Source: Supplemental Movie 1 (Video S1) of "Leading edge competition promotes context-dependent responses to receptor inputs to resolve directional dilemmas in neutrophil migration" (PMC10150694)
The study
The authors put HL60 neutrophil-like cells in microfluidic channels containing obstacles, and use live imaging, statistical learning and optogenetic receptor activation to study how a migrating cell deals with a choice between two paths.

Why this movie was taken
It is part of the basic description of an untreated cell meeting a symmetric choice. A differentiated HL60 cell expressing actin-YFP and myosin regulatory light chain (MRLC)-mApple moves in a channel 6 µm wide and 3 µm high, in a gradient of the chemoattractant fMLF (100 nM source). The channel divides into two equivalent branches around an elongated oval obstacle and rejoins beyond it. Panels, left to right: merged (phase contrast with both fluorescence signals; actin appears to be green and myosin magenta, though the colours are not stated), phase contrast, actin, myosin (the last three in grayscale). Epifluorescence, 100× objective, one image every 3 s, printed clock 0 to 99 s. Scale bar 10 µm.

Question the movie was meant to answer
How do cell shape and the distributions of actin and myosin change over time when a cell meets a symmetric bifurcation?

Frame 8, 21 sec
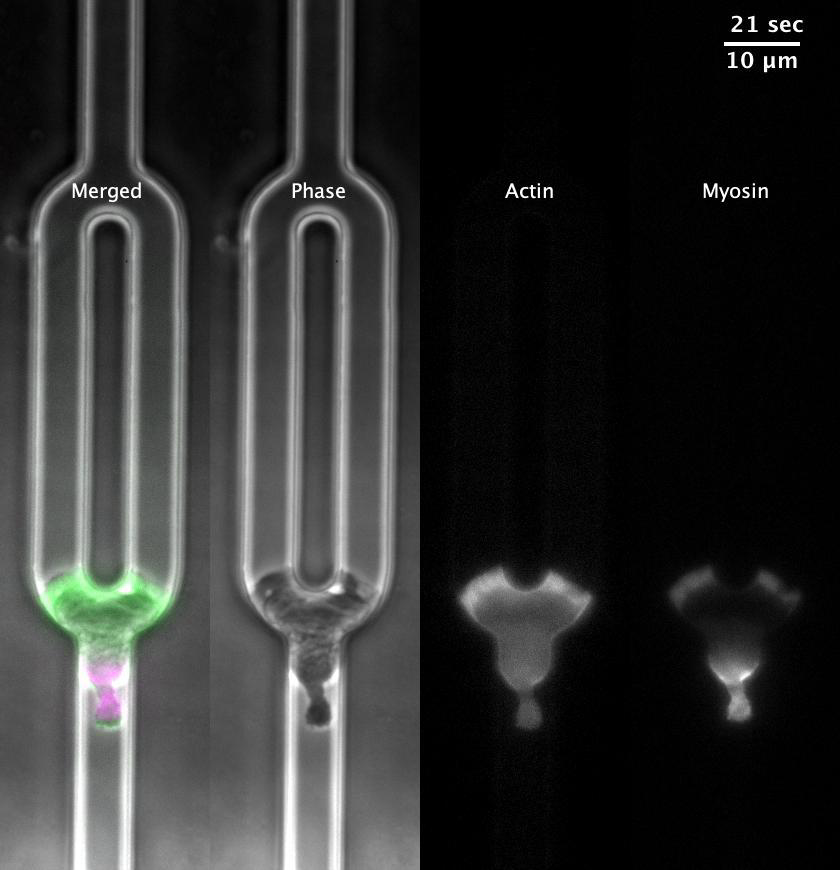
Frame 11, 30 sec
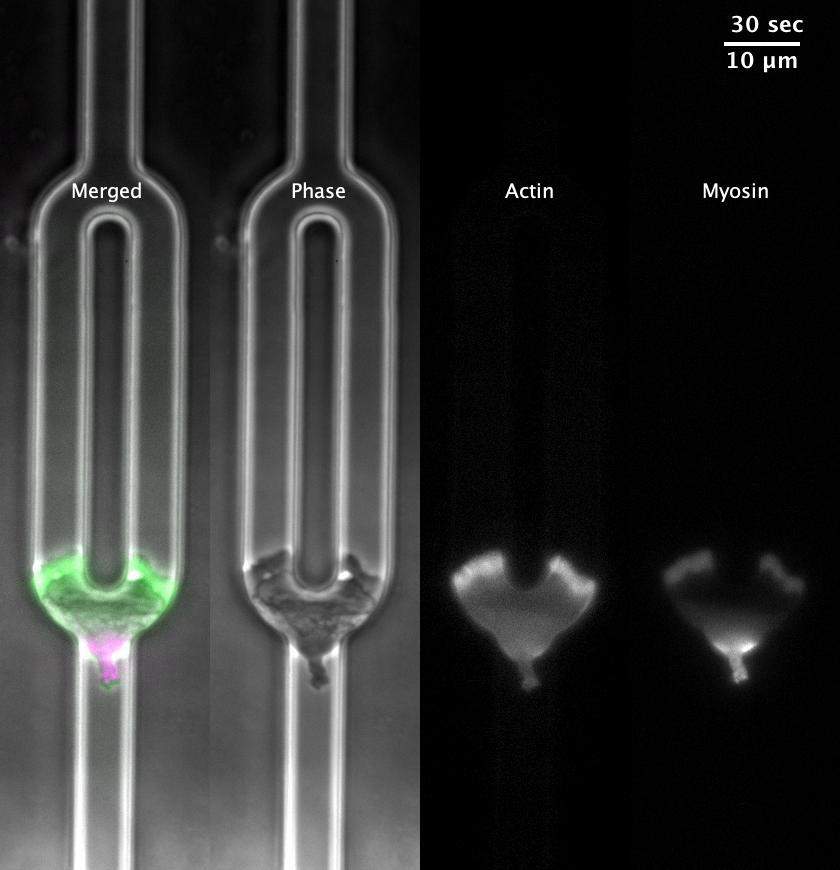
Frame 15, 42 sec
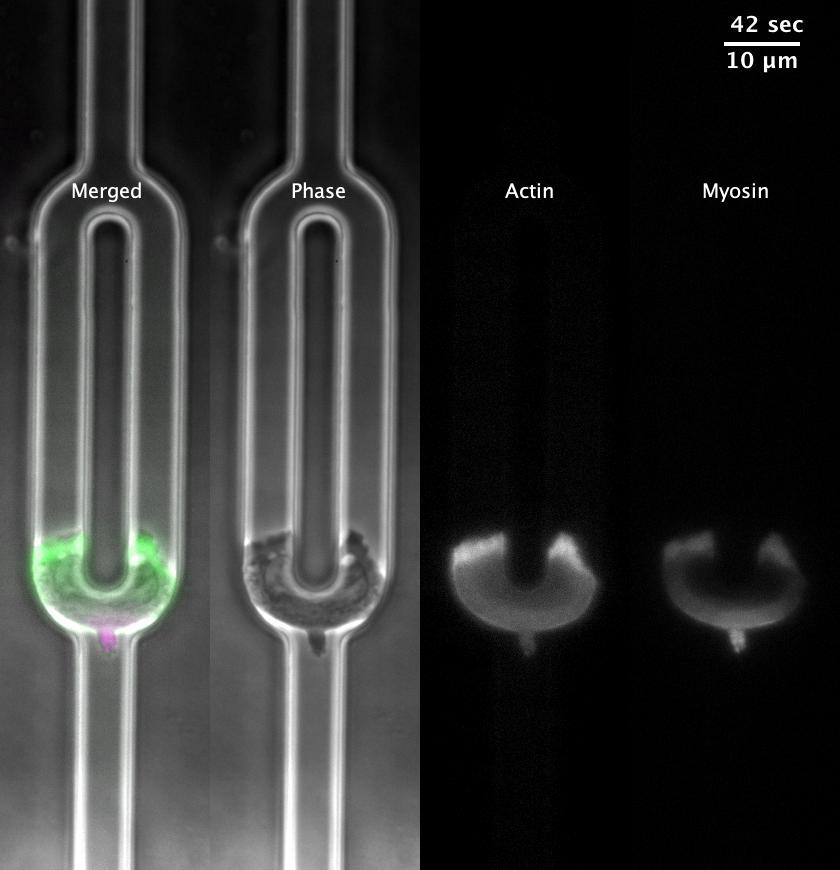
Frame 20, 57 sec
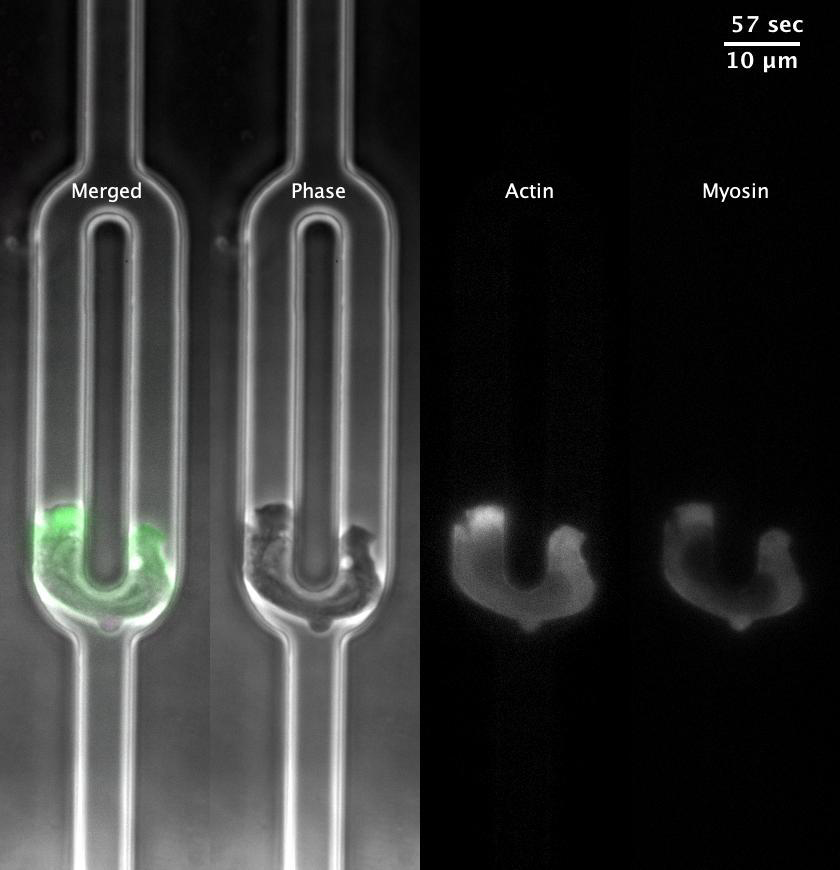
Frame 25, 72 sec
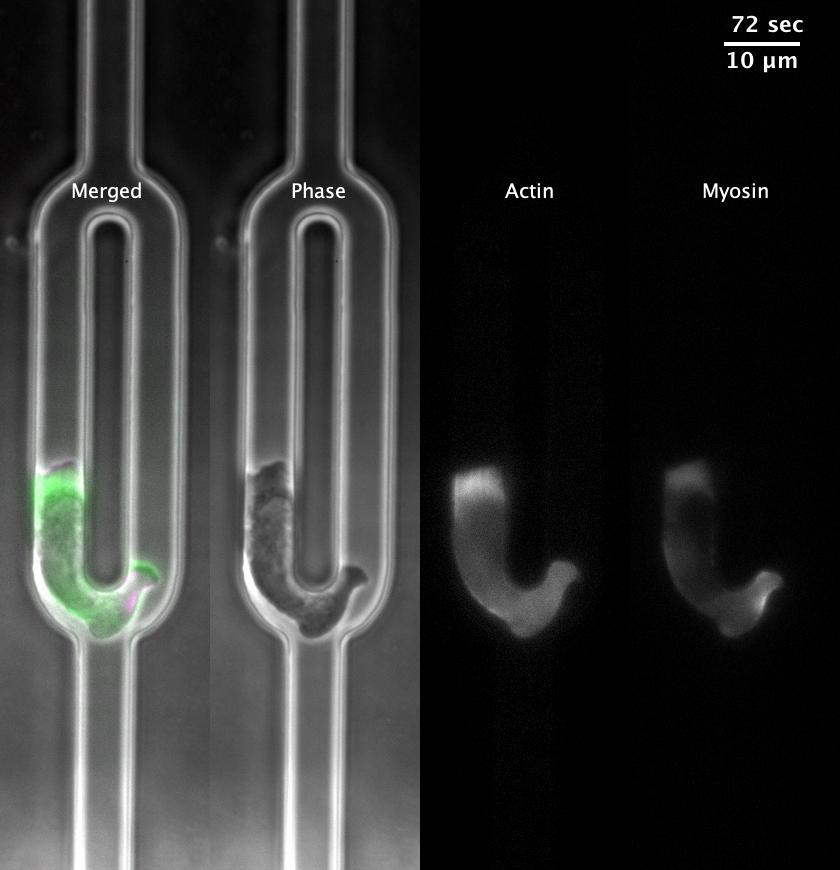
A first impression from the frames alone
The cell loses its focused myosin rear before it chooses a front. Seen: MRLC goes from an intense crescent at the tail (30-36 s) to a dim, broad band and then thin lines on both flanks (42-63 s). The uropod shrinks to a bump. The losing lobe's actin band fades mainly at 45-54 s, so rear dispersal starts slightly earlier. Established: front and back modules inhibit each other and help maintain polarity. Inference: the cell passes through a state with two fronts and no dominant rear, which may leave a weakened front free to become the new rear. The notes describe the dispersal but do not treat it as a possible step in the decision.

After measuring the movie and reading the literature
Rear myosin spreads out before one front retreats
In the one filmed immune cell with visible myosin, the tight patch of this contractile protein at the tail spreads out as the tail leaves a narrow channel, a few seconds before one of two competing fronts stops, but nothing here tests whether the spreading helps the cell choose.

No test of cause was possible: only one cell has a myosin channel, and no movie perturbs the rear. What follows is one cell's sequence.

As this neutrophil-like cell splits around the obstacle, the myosin packed into its tail disperses. That observation holds. Peak MRLC falls 58% between 27 and 57 s while total MRLC falls about 10% and the median rises, so protein is redistributed, not bleached. Actin in the same outline keeps its spread (Gini 0.29-0.31) while myosin goes from 0.49 to 0.33, which rules out focus, thickness or shape as sufficient causes. A bright focus returns in the losing arm by about 75 s. The 'thin lines' on the flanks are minor; most signal becomes diffuse.

The order is as the first reader said, by a small margin. The tail leaves the channel from 29 s; rear speed and MRLC focus start to fall at 32-34 s; the losing front slows from 42 s and its actin drops from 44 s. By half-loss the lead is 3-11 s.

Why the myosin disperses is less clear. The simplest reading is that MRLC concentrates at edges being retracted and spreads when the rear exits, widens and slows. Onset times and the later focus in the retracting arm fit. But within the fall itself, detrended MRLC and rear speed do not correlate positively, and after 84 s the rear speeds up while its focus fades. Meanwhile cell area rises from its minimum at 30 s to its maximum at 51 s, matching the stretching that the authors link to weakening fronts. Myosin loss and front stall may both follow from the rear arriving at the fork.

In 4 of 5 other movies the cell-body rear slows at the junction before or about when the loser stalls, yet in those same four a tail knob or tether persists while the loser retracts. Removing the tail is thus not required; whether its myosin had dispersed is unseen.

The source shows these frames in Fig. 1C without comment, and its sketches keep myosin at the old rear through the competition. The nearest opened paper, PMC8595366, already shows that weak myosin rears change role more readily in straight channels, and in reversals direction changes before myosin polarity. What is left as new is one cell's timing at a fork. Two relevant papers could not be read. The authors' 164 events could settle whether the timing is general.

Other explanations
1. Permissive step (first reader's idea): losing the old rear frees a front to become the rear. For: order correct in 1 of 1 cell; weak myosin rears are receptive in PMC8595366. Against: lead of 1-4 frames, no perturbation; tails remain through loser retraction in 4 of 5 other movies (their myosin is unseen); in optogenetic reversals direction changes before myosin polarity does (Supp. Fig. 2). Neither deciding test could be run. About 0.12.
2. Shared cause, stretching: once the rear stops, the fronts pull against a fixed length and the weaker stalls; myosin loss is a parallel effect. For: cell area is lowest at 30 s (249 µm²) and highest at 51 s (264 µm²); the paper's mean area curve also dips and rises, and stretching correlates with Cdc42 loss (Fig. 4D, H, I). Against: no tension measurement; 1 cell. About 0.25; it can hold together with the best explanation.
3. Artefact (bleaching, saturation, focus, display, thickness): excluded by total MRLC, the same-mask actin control and the later refocusing. Under 0.05.
4. Direct transfer of myosin from old rear to losing arm: not seen; the losing flank brightens only at 66-72 s, after the diffuse phase. About 0.05.

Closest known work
Nearest opened besides the source: PMC8595366, same group, HL60 cells in straight channels: strong rear myosin blocks receptor response, weak rears can become fronts, myosin relocation lags Cdc42. Same: rear strength gates role change. Left as new: the timing of old-rear MRLC dispersal against front stall at a fork, in one cell.
PMC10150694 (source, opened): contains the images; describes front weakening and later myosin at the loser; not the rear dispersal.
PMC7265309 (opened by search words): dendritic cells; Lfc and myosin at retracting protrusions, ROCK needed to resolve competing ones. Differs: microtubule-led, and not about losing the old rear.
PMC12757058 (opened by search words): macrophage and endothelial branching; actin in winning, losing and back arms; myosin left out of the model.
PMC13015316 (search abstract only): neutrophil myosin architectures and persistence.
Not readable: PMC3001269, neutrophils in bifurcating channels (not in the open collection); Tsai 2019 Dev Cell on dynamic rear myosin (not found). Either could already contain part of this, so novelty is uncertain.

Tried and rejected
Bleaching, saturation, drift, focus and thickness as causes. A check flank comparison discarded (panels misregistered by about 8 px; corrected in a check, though offsets still vary by a few px with mask threshold, so flank values are soft). A check segmentation discarded (included the grey page border); a check replaces it, but its rear position is unusable in S4 (debris) and noisy in S7. The strong rear-speed correlation in a check used smoothed, trending data; the unsmoothed, detrended repeat gives no support within the fall alone, so my preferred reading was lowered from 0.6 to 0.5. S6, S8 and S9 were not opened: their captions give the Cdc42 sensor, not myosin.

